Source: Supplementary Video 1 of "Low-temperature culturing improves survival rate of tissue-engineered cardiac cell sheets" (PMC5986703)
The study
The authors stack sheets of neonatal Sprague Dawley rat heart cells, culture them at temperatures from about 20 to 37 °C, and test cell viability, endothelial network formation and the outcome of transplantation under the back skin of nude rats.

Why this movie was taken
It belongs to the transplantation experiment. A graft of five layered cardiac cell sheets was placed under the back skin and covered with a 0.5 mm silicone sheet; about 2 weeks later the site was reopened and observed. Grafts were either cultured at low temperature (30 °C, 7 days) before transplantation or prepared at 37 °C and transplanted immediately. The caption does not say which is shown; the text suggests the low-temperature one, but this is unsure. Single colour view of the opened site, with no fluorescent marker; bright white patches are probably light reflections. The movie opens dark, apparently a video fade-in. No clock or scale bar is visible in the supplied frames; frame interval and scale are not stated. Host breathing or heartbeat could also move the tissue.

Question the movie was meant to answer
What does the transplanted tissue look like at the opened site, and does any part of it move, where and in what pattern?

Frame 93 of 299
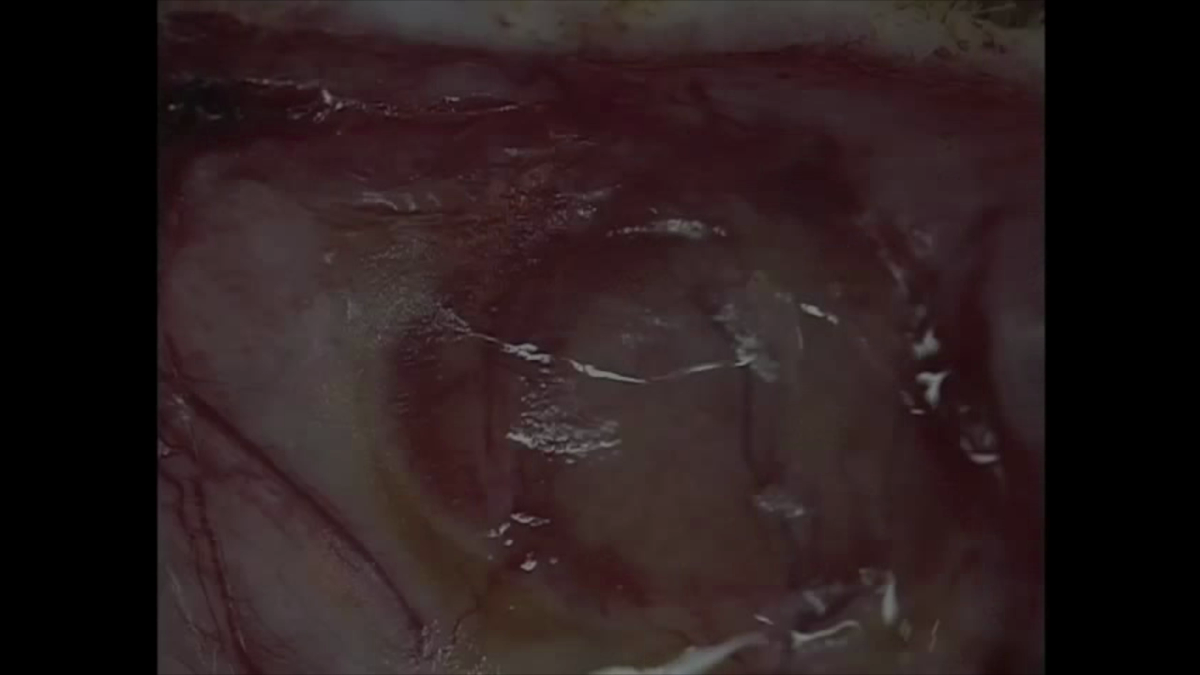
The opened site holds a graft of neonatal rat heart cells that has spent about two weeks against the host's subcutaneous tissue. Each stacked sheet contains cardiomyocytes with fibroblasts and endothelial cells. In such sheets, cardiomyocytes typically fire spontaneously and pass the action potential through gap junctions, and calcium release then drives their sarcomeres, so a coupled graft beats as one at its own rhythm. Stacked layers soon outgrow oxygen diffusion, so survival depends on host vessels joining the graft's endothelial network, which the low-temperature culture may have been meant to preserve.

In this frame the host bed is well vascularised: branching, blood-filled vessels run through the pale connective tissue beside a rounded, translucent area with a blood-rich border. That area is probably the graft site, perhaps wrapped in thin host tissue, though its outline could partly reflect the silicone cover or a healing capsule. Dark, vessel-like lines cross it, but I can't tell whether they perfuse the graft or simply lie over or under it. The yellowish rim may be fat or fluid.

A single frame, dimmed by the fade-in, cannot show beating. The test is whether a local area shortens rhythmically, independently of breathing or the host pulse.

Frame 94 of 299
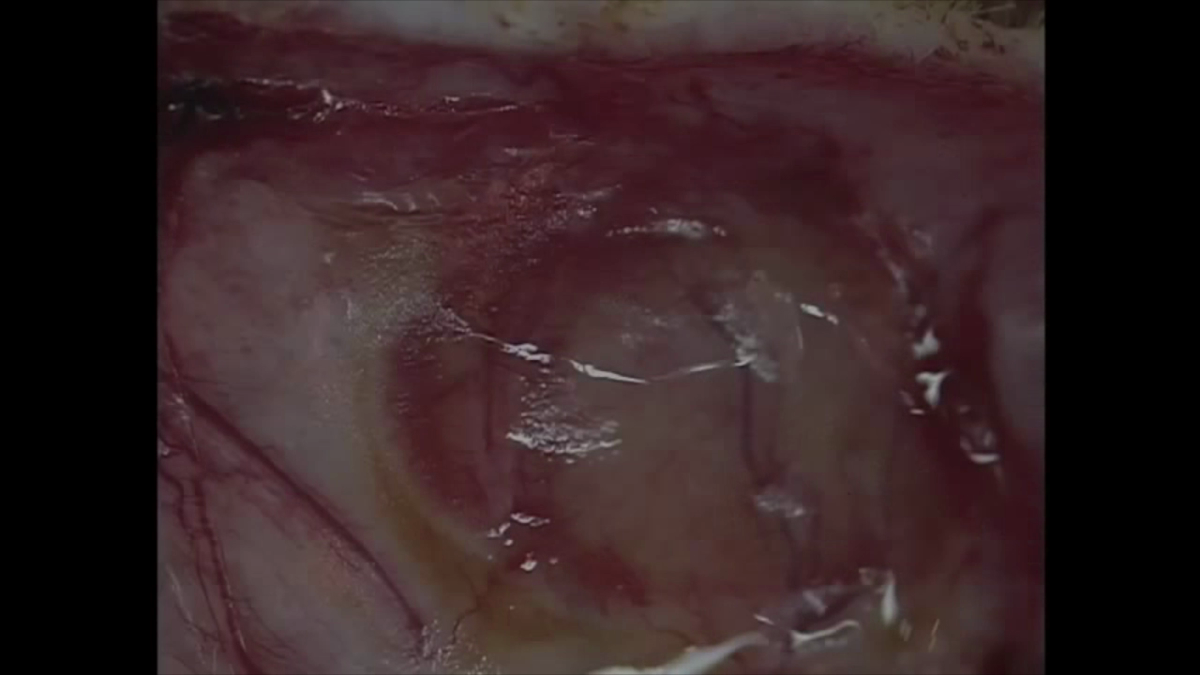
Neither graft nor host tissue visibly moved between these two neighbouring frames: the vessels crossing the rounded area, its blood-rich border and the wet surface folds all keep their positions. The tissue looks redder only because the fade-in brightens everything, cut skin edge included, so this is not a rise in blood flow.

One still interval doesn't argue against a living, coupled graft. Cardiomyocytes spend part of each cycle relaxed, while calcium is pumped back into the sarcoplasmic reticulum, and a single frame step may be too short to show shortening. The host's breathing and pulse don't visibly shift the site here either, but one frame step is just as short for sampling those rhythms.

With more light, fine branching vessels show better in the yellowish rim beside the presumed graft, supporting a vascularised border, but they don't show whether host blood enters the graft.

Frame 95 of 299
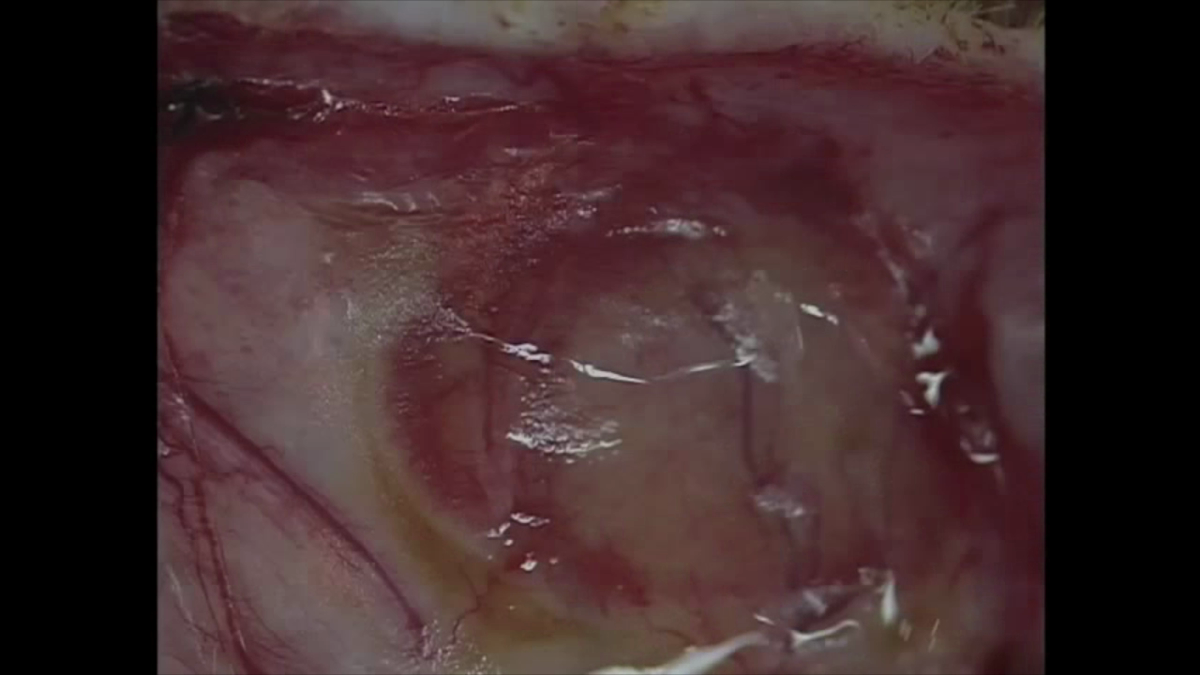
The graft and host bed again hold still over this one-frame step: the vessels over the presumed graft, the blood-rich crescent along its border and the host vessels beside it keep their positions and widths. The whole site, cut skin included, brightens together with the fade-in, so the stronger red does not report vessel dilation or new filling. Three still frames in a row fit tissue at rest between beats, but equally a graft that isn't beating, because the time they span is unknown.

The better light makes one contrast clearer. The centre of the rounded area is pale tan and translucent, while the crescent on its border is deep red with diffuse edges. The crescent could be a dense capillary bed where host vessels meet the graft, or blood that leaked or pooled when the site was opened. Colour alone can't separate these, and neither reading shows that the graft itself is perfused.

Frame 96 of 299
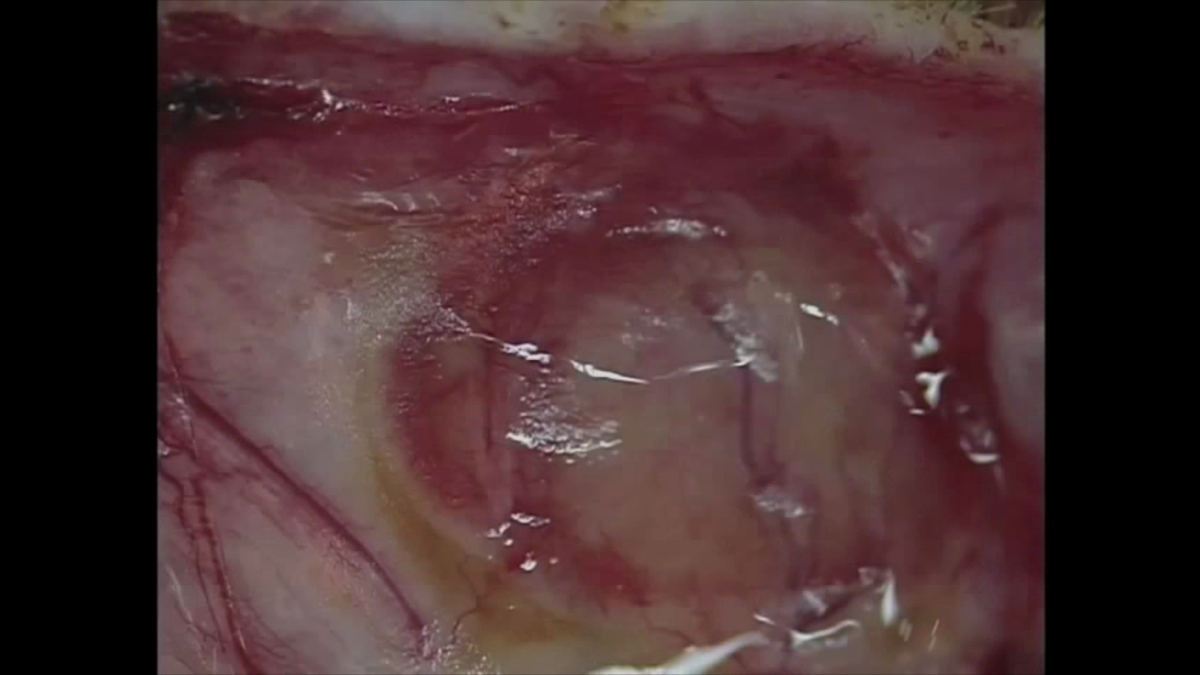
The graft and host bed stay mechanically quiet for another frame step. The vessels over the presumed graft, its blood-rich border and the folds of host connective tissue keep their positions. Even the glints on the wet surface, which would shift if a contracting layer tilted the tissue slightly, hold their shape. Any cardiomyocytes here are therefore either between beats or shortening too weakly to deform the tissue above them, or this part of the graft isn't beating. Four closely spaced frames can't decide between these.

The only change is more light from the fade-in, shared by graft, host tissue and cut skin, so it reports no change in perfusion. It does show that the blood-rich border is patchy, with the crescent on one flank and a separate diffuse patch along the lower edge. That could be uneven vessel ingrowth from the host or small local bleeds, and stillness doesn't favour either.

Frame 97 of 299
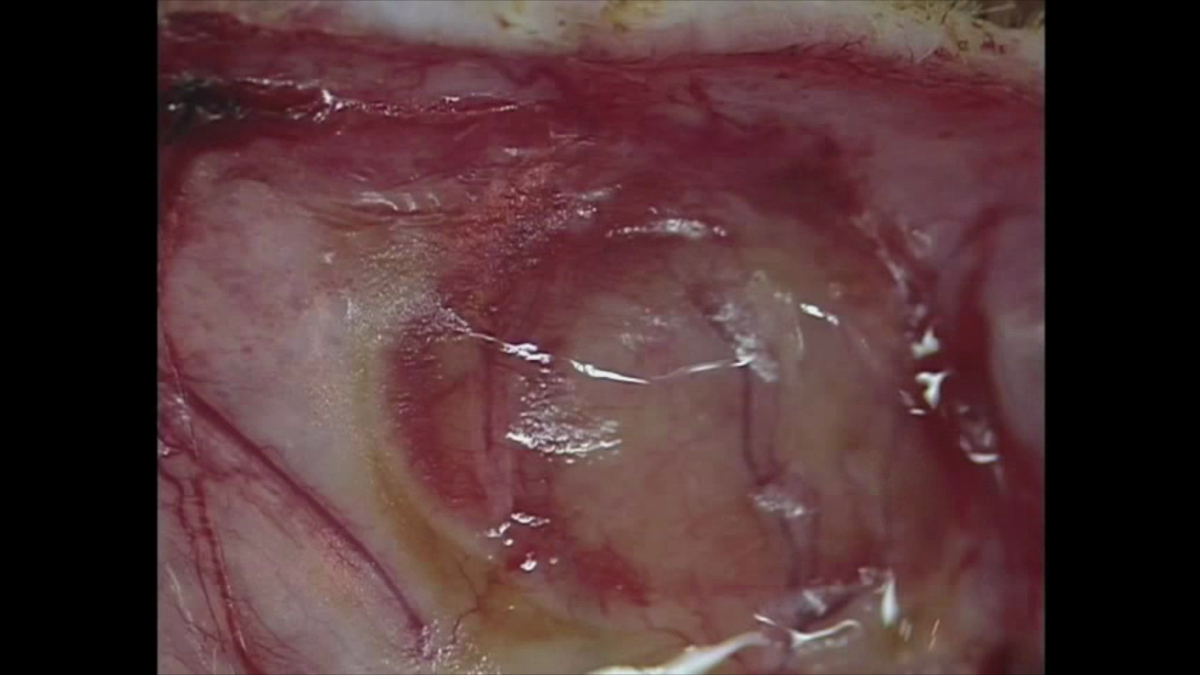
The graft and host bed remain still over this step. The long vessels over the presumed graft, its blood-rich border and the host vessels alongside keep their courses and widths, and the host connective tissue beside the border holds its folds. No local shortening is visible, so any cardiomyocytes here are still at rest or contracting too weakly to move the surface.

The added brightness is again the fade-in, but it brings out finer anatomy. Thin, branching lines now show faintly within the pale central tissue, and the blood-rich patch along its lower edge looks streaky rather than uniformly stained. That tips the reading slightly toward small vessels in the border instead of blood pooled at opening, though some leakage could coexist. These vessels were probably there all along and have only become visible. They may belong to a thin host capsule over the graft, so they don't yet show that the cell sheets are perfused.

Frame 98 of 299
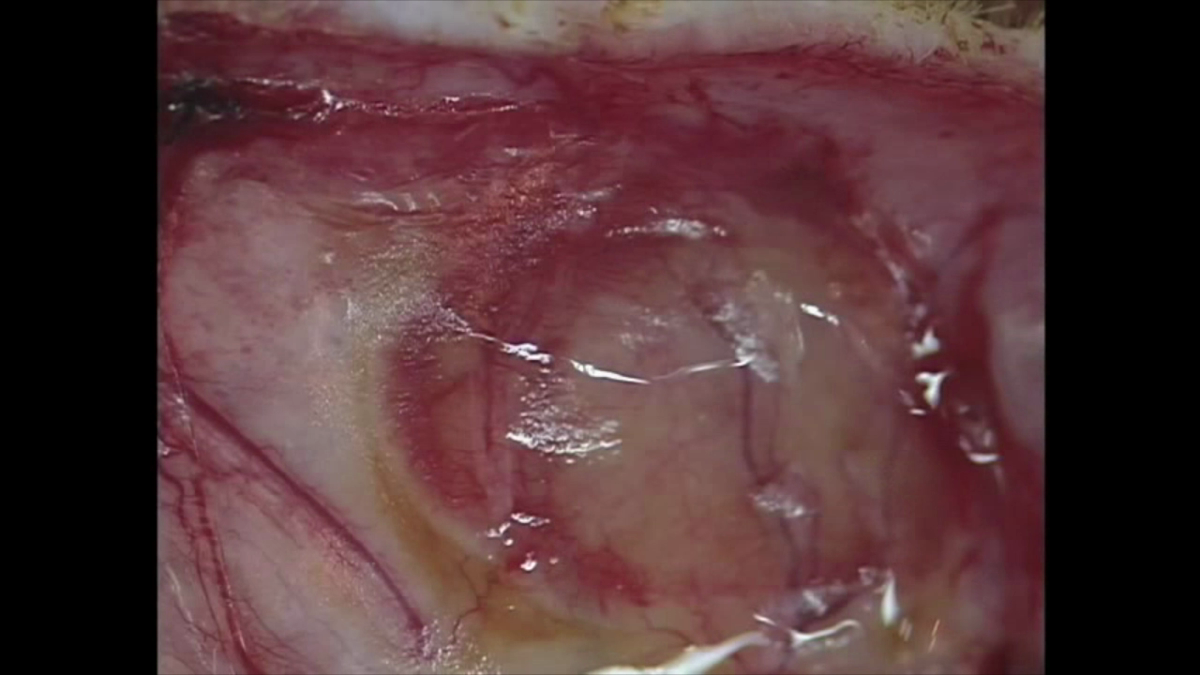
The graft and host bed stay still for another step. The vessels over the presumed graft, its blood-rich border and the fine folds where host connective tissue meets that border all hold their positions, so any cardiomyocytes here show no shortening strong enough to deform the surface.

The tissue changes most in the pale host connective tissue outside the graft, and only by brightening with the fade-in, which is not how a beating graft would look: contraction should displace tissue within or next to the cell sheets. Small reddish spots in this host tissue are now slightly clearer. They could be tiny vessels or pinpoint bleeds from reopening the site, and they say nothing about graft perfusion. Whether the graft beats remains open, because six neighbouring frames may all fall within one relaxed phase.

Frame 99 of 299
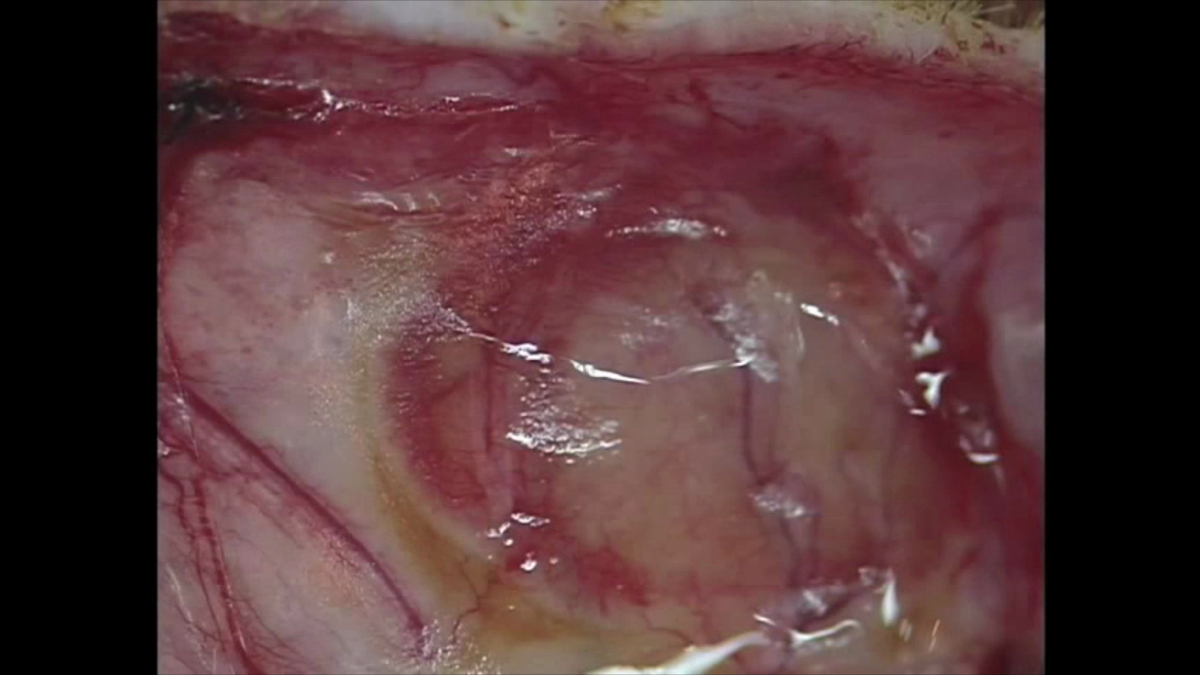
The graft and host bed show no visible movement over this step. The vessels crossing the presumed graft keep their courses, its blood-rich border keeps its outline, and the folded host connective tissue beside it neither stretches nor slackens. Any cardiomyocytes here are therefore still relaxed, too weakly coupled or too few to pull on the overlying tissue, or not beating at all.

The pale host tissue outside the graft looks brighter, but its tiny reddish spots neither spread nor fade, so the change is again the fade-in, with no sign of fresh bleeding or altered blood flow.

The host's own breathing and heartbeat don't show either, so these seven frames may simply cover too little time to catch any rhythm, whether the host's or the graft's.

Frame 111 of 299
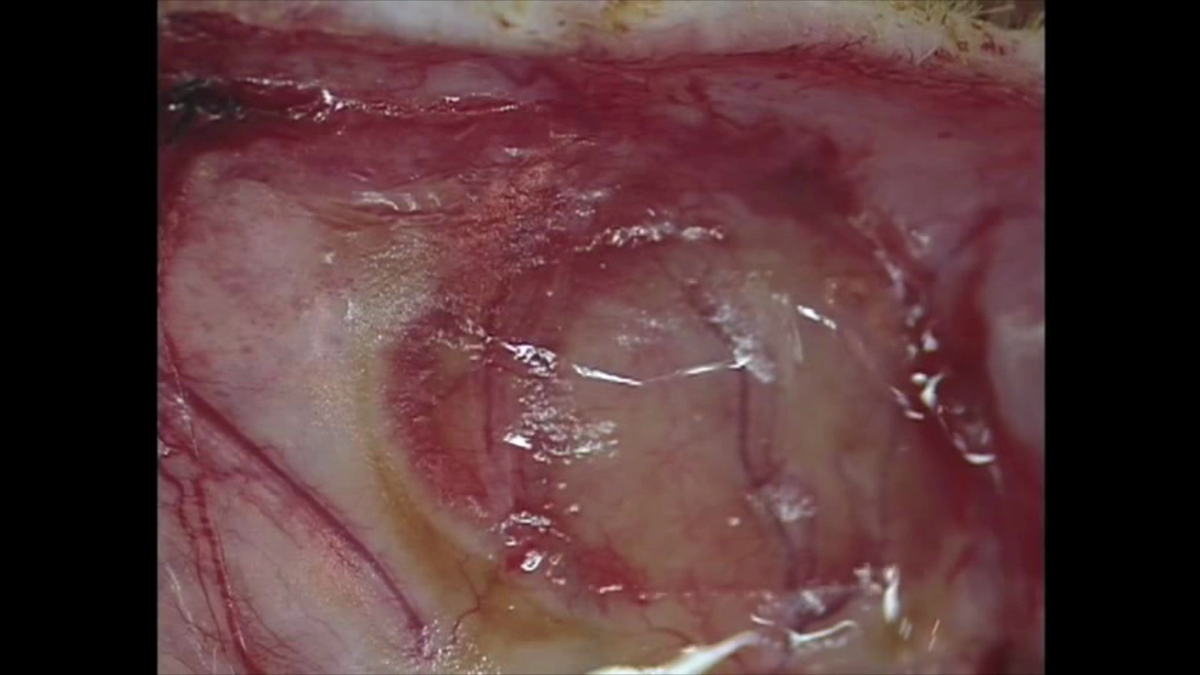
The tissue within the rounded area makes its first clear movement, probably the start of a graft contraction. It stays at rest for most of the interval, then in the last two or three frames begins to draw together. The blood-rich crescent moves inward, while the long vessel across the pale centre moves the opposite way, toward the crescent, by about a quarter of its own width. Over the crescent and along the upper border, smooth wet reflections break into fine specks, as expected if the surface wrinkles over shortening tissue. The opposite flank begins to move in the same few frames.

The host vessels and pale connective tissue beside the crescent hardly move, and the cut skin holds still. Two parts of the area approaching each other is what shortening inside it would produce; breathing that carried the whole site would shift both the same way. A quick, local onset fits coupled cardiomyocytes firing nearly together, with calcium release driving their sarcomeres. This weakens my earlier option of a graft that isn't beating, but a twitch of host muscle beneath or a transmitted pulse remains possible. Relaxation and rhythmic repetition haven't been seen yet.

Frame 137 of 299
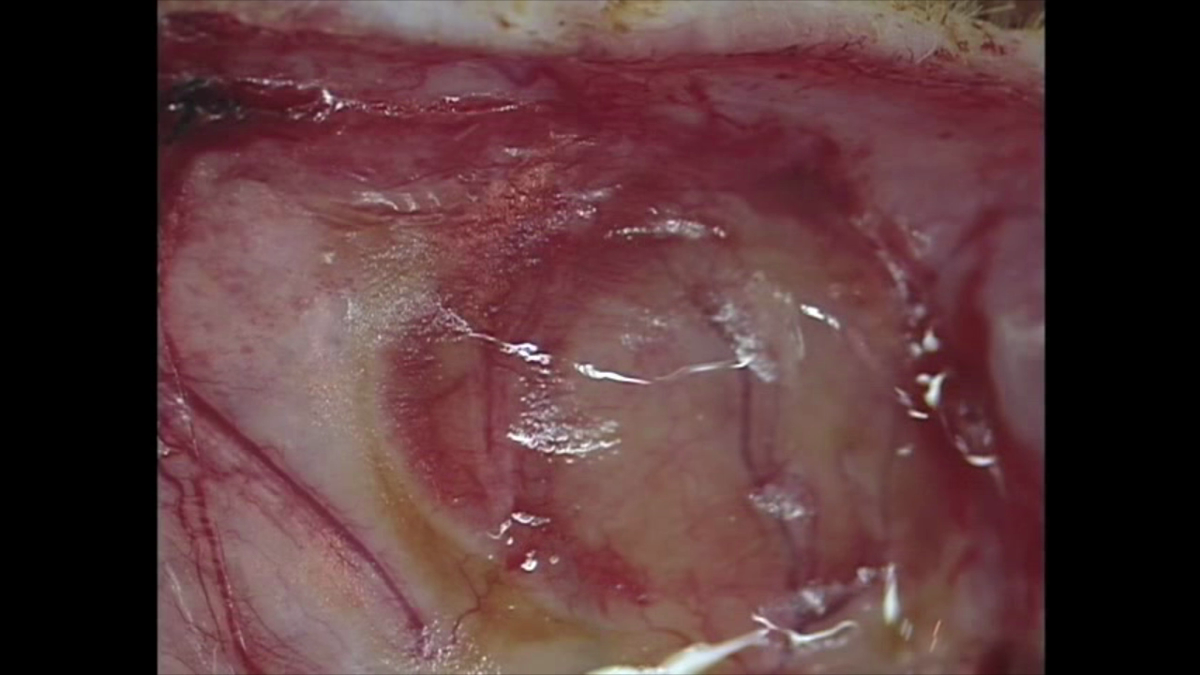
The tissue within the rounded area completes one twitch and relaxes, probably a single graft beat. The area draws together further and is tightest about six frames in, when a chain of specks lines the lower border. It is then half recovered by about frame 125 and mostly slack by the last third, although some 15-20% of the crescent's displacement remains.

This rise over about eight frames and slower fall fit cardiomyocytes contracting nearly together, then relaxing as calcium is pumped back into the sarcoplasmic reticulum. The crescent moves inward while the pale centre and its long vessel, carried by about half the vessel's width, move toward the crescent. Between the crescent's outer edge and that vessel the tissue shortens by about 3%, and the upper and lower borders also approach each other. The wrinkling is strongest along the crescent and lower border, but the shortening reaches well into the centre, so the contractile cells need not lie only at the rim.

Host tissue beside the crescent is tugged slightly toward the graft, by about a sixth of the crescent's own movement, which suits passive tissue pulled by an active neighbour. Convergence from several sides is hard to get from breathing or a pulse, though a local host muscle twitch could still look similar. A second twitch with the same pattern would test for rhythm.

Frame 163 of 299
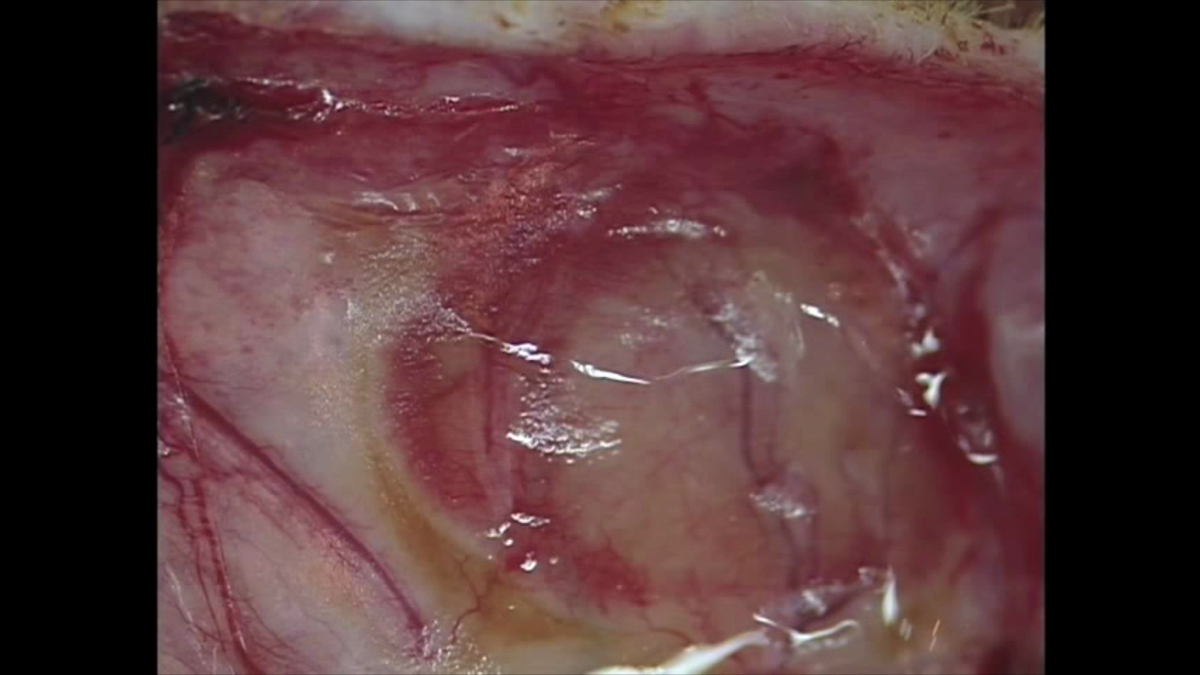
The tissue within the rounded area finishes relaxing and then rests, with no second twitch visible. The first half of the interval holds a slow tail: the crescent, the lower border and the tissue on the opposite flank all creep the last part of the way back, reaching their resting positions around frame 150, when a small wet glint on that flank also disappears. A tail shared by the whole area fits slow elastic recoil of graft and capsule after the cardiomyocytes have stopped shortening, or the last slow part of their own relaxation. After that, the long vessels, the crescent and the border reflections hold still.

The pause bears on what drove the twitch. More than 50 frames have passed since its onset without another. If the movie runs near ordinary video speed, which isn't stated, a rat's heart, at around 300-400 beats per minute (PMC5371992), would have pulsed repeatedly in that time. That weakens the transmitted-pulse option and fits a graft with its own slow pacemaker. Slow breathing or an isolated host muscle twitch is harder to exclude by timing, and rhythm remains unproven until the same pattern returns.

